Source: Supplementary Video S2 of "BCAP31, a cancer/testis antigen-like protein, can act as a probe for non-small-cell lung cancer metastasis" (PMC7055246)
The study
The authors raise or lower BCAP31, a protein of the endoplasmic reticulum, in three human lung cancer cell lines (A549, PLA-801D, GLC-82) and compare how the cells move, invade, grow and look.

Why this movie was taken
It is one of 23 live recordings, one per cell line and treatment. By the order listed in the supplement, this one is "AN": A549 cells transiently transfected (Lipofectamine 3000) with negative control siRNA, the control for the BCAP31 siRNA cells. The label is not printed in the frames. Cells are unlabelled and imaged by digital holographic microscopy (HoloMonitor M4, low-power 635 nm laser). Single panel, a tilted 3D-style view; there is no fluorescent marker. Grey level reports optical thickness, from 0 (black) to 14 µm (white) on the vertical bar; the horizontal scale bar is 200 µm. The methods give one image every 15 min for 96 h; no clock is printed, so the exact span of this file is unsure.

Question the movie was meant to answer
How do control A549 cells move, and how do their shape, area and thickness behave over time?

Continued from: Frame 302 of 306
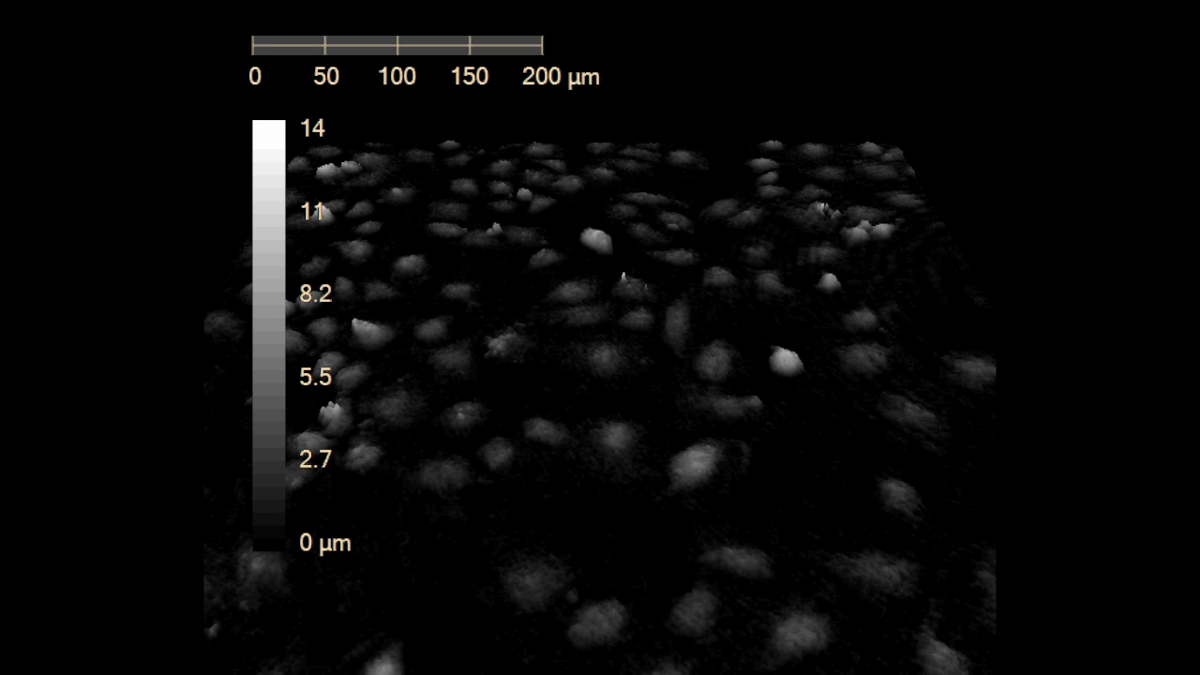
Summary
Control A549 cells attach, crawl individually, and interrupt spreading to divide. In this cell type, actin lamellae and integrin adhesions support spreading while myosin II retracts the rear. At mitosis, adhesions loosen and cortical tension rounds the cell (PMC7423972); these molecules are inferred, not imaged.

Frames 1–49 show a loose patch remodelling, with one probable division. Three cells round by frame 67 and divide by 91. The patch dome of frame 109 has cleaved by 127. Three more cells round by 145 and divide by 157, including the nearer foreground cell. After a quieter stretch around 181–199, four cells are at different mitotic stages by 229. Divisions continue to the end, with two new domes at 302. Daughters usually flatten within one or two recorded images.

Separate cells gradually settle the bare area beside the patch: their cover rises from about 4% to 20%, against about 27% elsewhere at the end, without a continuous front. The file holds 51 distinct images, each repeated for six frames. At the stated 15 min interval this is about 12.5 h. The roughly 27 roundings seen would then imply doubling in very roughly 28 h, near the 22–23 h reported for A549 (PMC3400648); spreading the file over 96 h would imply about nine days. The shorter span is therefore likelier, though no clock proves it.

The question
Control cells make short, individual movements, turning, exchanging neighbours and extending or withdrawing tapered ends (31–67, 181–199, 247–302). Sisters move apart after division (169–199, 289–302). Interphase cells stay low, typically a few micrometres thick, and alternate between oval, wedge and spindle shapes. Mitotic cells become compact domes about 9–13 µm thick, from about 3.5–6 µm two images earlier (67, 109, 145, 247, 302), then broaden and thin as daughters re-spread. Area and thickness also trade off without division: the farther foreground cell spreads by about 40% while thinning from about 8 to 5 µm (1–205), then thickens and contracts (271) before spreading again.

The movie answers the question partly: behaviour and reversible shape changes are clear, but absolute speed and area are not. Perspective, coarse sampling and inferred timing limit measurement, and thin lamellae can go undetected. A BCAP31 effect needs the paired knockdown recording.

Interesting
First, sisters often re-spread unequally: one flattens while the other stays compact (127, 169, 181, 289). They may inherit different adhesions or meet different surroundings. I am fairly sure of the asymmetry, not its cause. Labelled paxillin and a membrane marker, followed in many sister pairs, would test this.

Second, the thick cell facing the once-bare area is the farther foreground cell of frame 1, followed through every image. It never divides, remodels repeatedly, and ends little more than one body width from its start despite a path several times longer. Over half a day, not dividing is unremarkable, but it could also be arrested or polyploid with adhesions that resist translocation. Confidence is high on its identity, low on its state. A FUCCI cell-cycle reporter, DNA content and LifeAct imaging would help.

Third, divisions are scarce at first: only one of about 27 roundings starts in the first ten images, then several start in each following ten. Recovery from transfection or handling might explain this, but confidence is low because numbers are small. Later apparent bursts (67, 145, 229) are no more clustered than chance would produce. Counting mitoses per true time point across replicates, with an untransfected control, would test it.

